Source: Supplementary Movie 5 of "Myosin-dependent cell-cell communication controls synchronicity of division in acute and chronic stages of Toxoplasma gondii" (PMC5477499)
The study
The authors examine the myosin motors of the intracellular parasite Toxoplasma gondii. Parasites multiply inside a parasitophorous vacuole in the host cell, and the authors use fluorescence recovery after photobleaching (FRAP) to test whether soluble protein moves between parasites of the same vacuole.

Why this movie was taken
It checks parasites grown in an animal rather than in cultured cells. A mouse was infected intraperitoneally with type I RH tachyzoites expressing YFP (green; called GFP-expressing in parts of the text), with no myosin mutation stated. Infected peritoneal cells were collected by lavage 3 days later and imaged on a slide. The red box labelled 1 in the first frame appears to mark the bleached and measured area. General FRAP protocol: three images, two bleaches at full 488 nm laser power, then an image every 5 or 10 s. The printed clock, apparently min:s, reads 02:55 in the last frame; the first shows none. Playback is 2 frames per second. No scale bar is visible in the frames shown.

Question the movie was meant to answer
After bleaching, does fluorescence change over time in the bleached area and in the rest of the vacuole, and if so how?

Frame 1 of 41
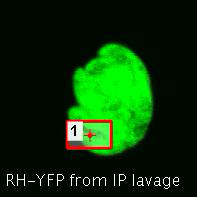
Toxoplasma tachyzoites fill this parasitophorous vacuole, the membrane compartment in which they multiply inside a host cell, here one from the mouse peritoneum. Each tachyzoite builds two daughters within itself (endodyogeny), and in cultured cells the progeny often stay joined at their basal ends around a residual body, which could act as a cytoplasmic bridge. The YFP is presumably soluble in the parasite cytosol, so it can spread by diffusion wherever cytoplasm is continuous but should not cross an intact plasma membrane.

Bleaching tests that continuity. If the targeted parasites are sealed off, they should stay dark, since new YFP synthesis and folding are too slow to refill them within about three minutes. If they are connected, they should regain signal while their unbleached neighbours lose some.

The vacuole appears to be in its pre-bleach state: YFP is strong throughout, including in the boxed parasites at one edge. Rounded lobes along one side are probably the ends of individual tachyzoites, and the dim patches may be organelles that exclude YFP or gaps between cells. The parasites are packed too tightly, and the signal is too near saturation, to count them or see any connections. The host cell carries no label and is not visible.

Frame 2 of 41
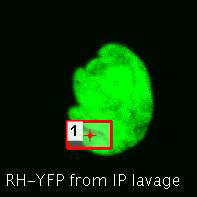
The vacuole did not visibly change: the tachyzoites keep their YFP, including those in the boxed area, so the bleach has not yet happened and this is probably the second baseline image. The parasites also hold their positions, with the lobed ends along one side where they were, as expected for tachyzoites that are replicating rather than gliding out of the host cell. Later changes in brightness can therefore be compared place by place.

Most of the dim patches recur at the same sites, which favours real structures, such as organelles that exclude YFP or boundaries between parasites, over noise; the finer mottling differs between the images and carries no meaning. The low-power scan causes no obvious loss of YFP, although near-saturated signal would hide a small drop. A steady baseline says nothing yet about connection, because YFP exchanging between equally bright parasites would leave no trace.

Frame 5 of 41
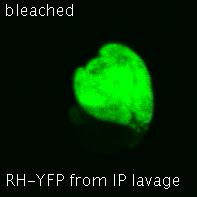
The bleach has destroyed nearly all YFP fluorescence in the tachyzoites at one end of the vacuole, probably at least two: before it, a dark cleft in the target area separated two parasite bodies, and both are now dark. The loss reaches well beyond the box, into the protruding lobe and across to the opposite side, and it ends along a smooth curve that resembles parasite surfaces. This suggests that YFP diffuses freely inside each tachyzoite and was carried through the beam until the whole cell was depleted, while plasma membranes limited its spread. Stray bleaching light may have contributed.

The parasites bordering the dark zone are dimmer than before, and the grainy patch at its far end is nearly lost. They could have been partly bleached or have already passed YFP to depleted partners; one post-bleach image cannot separate these. Most other parasites stay bright, leaving the steep difference in YFP needed to reveal exchange. Recovery is not yet visible.

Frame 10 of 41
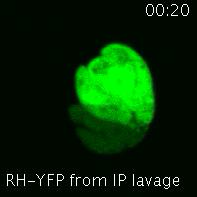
The bleached tachyzoites are regaining YFP, which suggests that their cytoplasm is connected to that of unbleached parasites in the vacuole. The rise is already faint at 0 s, continues steadily, and by 20 s has reached only about a fifth of the original level. At least two bodies recover, since the dark cleft between them has reappeared, and the protruding lobe probably belongs to one of them.

Each body brightens almost evenly, with no front spreading from the bright border, and the boundary with the bright parasites stays steep. This fits YFP entering through a narrow bridge, perhaps at the basal ends, and then mixing quickly inside each cell; leakage across the whole shared surface is less likely. The bridge itself is not visible.

Donors have started to pay for this: the bordering parasite and the parasite at the far end of the vacuole each lose about 7%, and the outer lobe about 4%, while near-saturated signal hides any loss in the centre. YFP returning from a reversible dark state could also give an even rise, but it would not drain the neighbours; in cultured vacuoles bleached whole, no signal returns within minutes (PMC6372287).

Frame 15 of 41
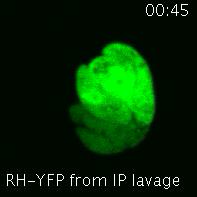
The bleached tachyzoites keep gaining YFP while unbleached ones now lose some, as expected if soluble protein is redistributing through shared cytoplasm. Between 20 and 45 s the bleached bodies brighten gradually and to similar levels, and the dark cleft between them now runs deeper into the group, as their outlines emerge. The parasite bordering them dims clearly, and the more distant lobes dim too. Signal from the central region stays near saturation, so any loss there is hidden.

This loss makes reversible dark-state recovery a weaker explanation, because that would not drain neighbours. Repeated scanning could bleach the donors, however, and would also dim distant parasites, so scan bleaching may contribute.

YFP should cross a single tachyzoite within about a second, so tens of seconds of refilling, with a sharp border still present, again suggests narrow bridges that limit the flow. Loss in distant lobes hints that the connection extends beyond adjacent cells, though its route is not visible.

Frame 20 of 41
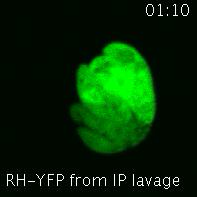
The bleached tachyzoites continue to gain YFP from 45 to 70 s, rising by about a quarter, while the parasite bordering them keeps losing it, by about 4%. The two are converging, and the border between them, sharp earlier, is becoming hard to trace, although the bleached bodies are still clearly dimmer. Because this neighbour dims instead of recovering, it is passing on more YFP than it receives, which makes it a net donor and not merely a partly bleached cell.

It is not the main donor now. The outer lobes along the opposite side of the neighbour lose about 10%, and the far end of the vacuole loses about as much as the neighbour does. YFP therefore probably reaches the bleached cells through links shared by several parasites, and distance from the bleached zone does not set a donor's loss.

The bright parasite along the opposite flank also lies against the bleached zone, yet loses only 2–3% and keeps a steep boundary there. Contact alone does not seem to set the exchange rate; differences in connection probably do, although near-saturated signal may hide some of that parasite's loss, and overlap of cells in depth could blur the comparison.

The bleached strip beside that bright parasite stays darkest, but it was already dim before bleaching and has refilled at least as fully, for its own starting level, as the other bleached bodies.

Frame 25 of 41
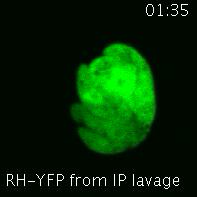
The bleached tachyzoites still gain YFP from 70 to 95 s, by about 13–16%, half the relative gain of the interval before, and the loss now shows widely among the unbleached parasites. The bright parasite along the flank loses about 5% and has dimmed enough for a thin, darker line, probably its boundary, to separate it from the centre. My earlier idea that it exchanges little is therefore weakened: near-saturation was probably hiding part of its loss. The outer lobes and the most distant parasite fade by a similar amount.

The bordering parasite now nearly matches the nearer of the two bleached bodies, while the farther one is still about a fifth dimmer. Little gradient remains between the neighbour and the body beside it, so further refilling probably draws on parasites farther away, with YFP passing through a shared network whose route stays unseen. Scan bleaching may add to the donors' loss, but the bleached cells gain under the same scans, so influx outpaces it there.

The darkest strip beside the flank parasite is brightening at a pace close to that of the other bleached cells, so it is neither isolated nor clearly slow. The centre stays near saturation, perhaps because parasites overlap in depth, so its contribution cannot be judged.

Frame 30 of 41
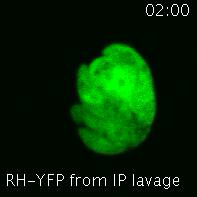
The exchange of YFP between tachyzoites continues at a slower pace: from 95 to 120 s the bleached parasites still gain about 10%, well beyond the flicker between images, while the unbleached ones lose some. At about 115 s the nearer bleached body becomes brighter than the bordering parasite. It was also the brighter of the two before bleaching, so the two have probably reached a similar degree of filling, not a reversed gradient.

The saturated area at the centre shrinks and a small round dim spot within it becomes clearer, so the central parasites' loss, hidden until now, is beginning to show. The bright patch in the lobe next to the bleached zone fades by about 4%, and the outer lobe by about 6%; the bordering parasite, with little left to give, loses only about 2%.

Slowing is expected as the difference in YFP that drives diffusion gets smaller. Yet the centre and the flank parasite remain clearly brighter than the bleached cells, so the vacuole has not equilibrated. Some connections are probably narrow or indirect, or some parasites are separate. Donors lose somewhat more signal than the bleached cells gain in this interval, so a little scan bleaching may contribute. The central spot may be an organelle that excludes YFP; nothing identifies it as a residual body.

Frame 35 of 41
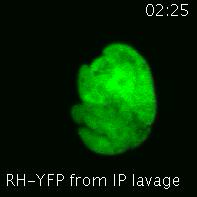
The exchange of YFP is slow but has not stalled. From 120 to 145 s the bleached tachyzoites gain another 6–9%, more than the flicker between images, and the strip beside the flank parasite rises with them. The unbleached parasites lose a matching amount of signal in total: about 6% in the outer lobe, 3–4% in the bright patch next to the bleached zone, and 2–3% in the flank parasite and the centre. A matched gain and loss is what redistribution of one pool of YFP predicts, and leaves little room for scan bleaching.

The vacuole still holds two levels of YFP: the lobe next to the bleached zone and the flank parasite keep distinct edges against their dimmer neighbours. If every parasite were widely connected, this difference should have run down sooner, so some connections are probably very restricted or absent. Greater cell depth could make the centre look brighter, but the bleached end was also bright before bleaching, so depth alone is an unlikely explanation.

The cleft between two bleached bodies stays dark while both sides have refilled to a similar share of their original YFP, which fits cells separated along their flanks and refilled through links elsewhere.

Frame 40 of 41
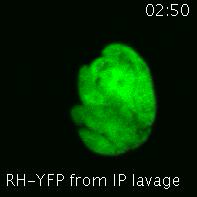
YFP exchange between the tachyzoites is approaching a plateau without having reached it: from 145 to 170 s the bleached parasites still gain roughly 2–6%, while their neighbours lose about 1–3%, and the step between the two groups remains. Net transfer is therefore slow but still running in the same direction, with the flank parasite and the centre now among the remaining donors.

The balance is informative. What the unbleached parasites lose in this interval is close to what the bleached ones gain, so the vacuole's total YFP signal holds steady under continued scanning. Had scan bleaching caused much of the donors' dimming, the total should be falling. This favours redistribution as the main cause of their loss, although one optical plane with some saturation cannot give an exact budget.

A small focus shift or slight parasite movement probably explains the local changes. A dark crescent between the outer lobe and the centre becomes clearer, and the cleft between the bleached bodies can at times be followed deeper. Both probably mark parasite boundaries or YFP-excluding organelles, since YFP leaving a cell should dim its whole cytoplasm.

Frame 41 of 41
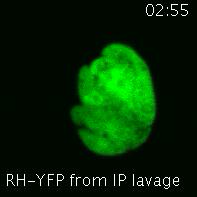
The vacuole did not visibly change its YFP distribution in these last 5 s: the bleached tachyzoites stay partly refilled, and the central and flank parasites stay brighter. The cleft between the two bleached bodies, followed deeper at times before, is now reduced mostly to a dark spot, so that detail was probably focus or image noise. The faint ring in the neighbouring lobe may be too.

Over the whole series, the bleached parasites regained up to about 60% of their original signal while unbleached ones lost it. Half of the gain came within the first 45–50 s, and a slow transfer was still under way at the end. This is best explained by soluble protein moving through cytoplasmic connections, so parasites grown in a mouse can share cytoplasm too. In cultured cells, other work links such exchange to actin (PMC5375643) and to myosin I at the residual body (PMC6372287); this movie does not test that. Sharing was incomplete within three minutes, partly because it had not run to its end and probably also because some connections are restricted or absent. It is one vacuole, and the bridges were never seen.

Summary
Toxoplasma tachyzoites divide by building daughters internally, and in culture the progeny can stay joined at their basal ends. In this mouse-derived vacuole, all parasites were strongly YFP-positive before bleaching. By frame 5, the bleach had darkened probably at least two parasites well beyond the box, to a few per cent of their original signal, as expected if YFP diffuses freely within each cell.

From 0 to 20 s those parasites brightened evenly to about a fifth of their original level, while the bordering and far-end parasites began to dim. By 70 s they had gained much more YFP, and losses had spread to the outer lobes. The nearer bleached body caught up with the bordering parasite by about 95–115 s. Transfer then slowed but did not stop: the bleached cells still gained about 10% from 95 to 120 s, 6–9% from 120 to 145 s and roughly 2–6% from 145 to 170 s, while the flank and central parasites slowly lost signal and stayed brighter.

The best explanation is diffusion of YFP through narrow cytoplasmic bridges, rapid mixing inside each cell, and a flow that slows as differences shrink. The remaining step suggests that some links are restricted or absent. No bridge was seen.

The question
Yes: fluorescence rises in the bleached area and falls in the rest of the vacuole. The two main bleached bodies recover to at most about 60% of their starting signal, half of this gain within 45–50 s (frames 5, 10, 15 and 20), and are still creeping up below the brighter parasites at the end (frames 35–41). The bordering parasite loses about 23% after 0 s, early; the outer lobe about a third, more gradually; the far end a quarter; the flank about a fifth; and the centre little, though saturation hides much of its loss.

The movie clearly answers how fluorescence changes, and strongly supports exchange between parasites. The signal lost by donors nearly matches the signal gained, and the vacuole's total after the bleach stays within a few per cent, so scan bleaching is a minor cause. In cultured vacuoles bleached whole, signal does not return (PMC6372287), which argues against new synthesis or a reversible dark state. The movie answers only partly how much is exchanged and by what route: signal near saturation hides donor loss, only one optical plane is shown, this recording contains no unbleached vacuole, and only one vacuole is shown.

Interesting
1. Parasites differ in how readily they share YFP, and distance does not explain it. The far-end parasite dimmed as early as the bordering one, and the outer lobes lost more, while the flank parasite, which touches the bleached zone, lost less and stayed brighter. A shared central link with branches of different width could do this. Confidence is moderate; saturation and overlap in depth complicate it. Photoactivating single parasites of known lineage, with a membrane marker, would test this.

2. Refilling has a time constant of about 75 s and shows no front, so bridges, and not cytoplasm, probably limit the rate. Cultured RH ΔKU80 vacuoles reached a plateau after about 1 min (PMC6372287), so this vacuole may be more tightly restricted, or simply larger. Confidence is moderate, because 5 s intervals would miss a fast front. Faster imaging, YFP fusions of different sizes and electron tomography of the basal ends would test it.

3. The strip beside the flank parasite stayed darkest after bleaching, but it was already dim before and regained about as large a share of its own signal as the other bleached bodies, at the same pace. It is therefore probably a region with YFP-excluding organelles or a parasite boundary, and not a slowly refilling cell. Confidence is moderate, because part of its YFP survived the bleach. Nuclear and membrane markers in 3D would identify it.

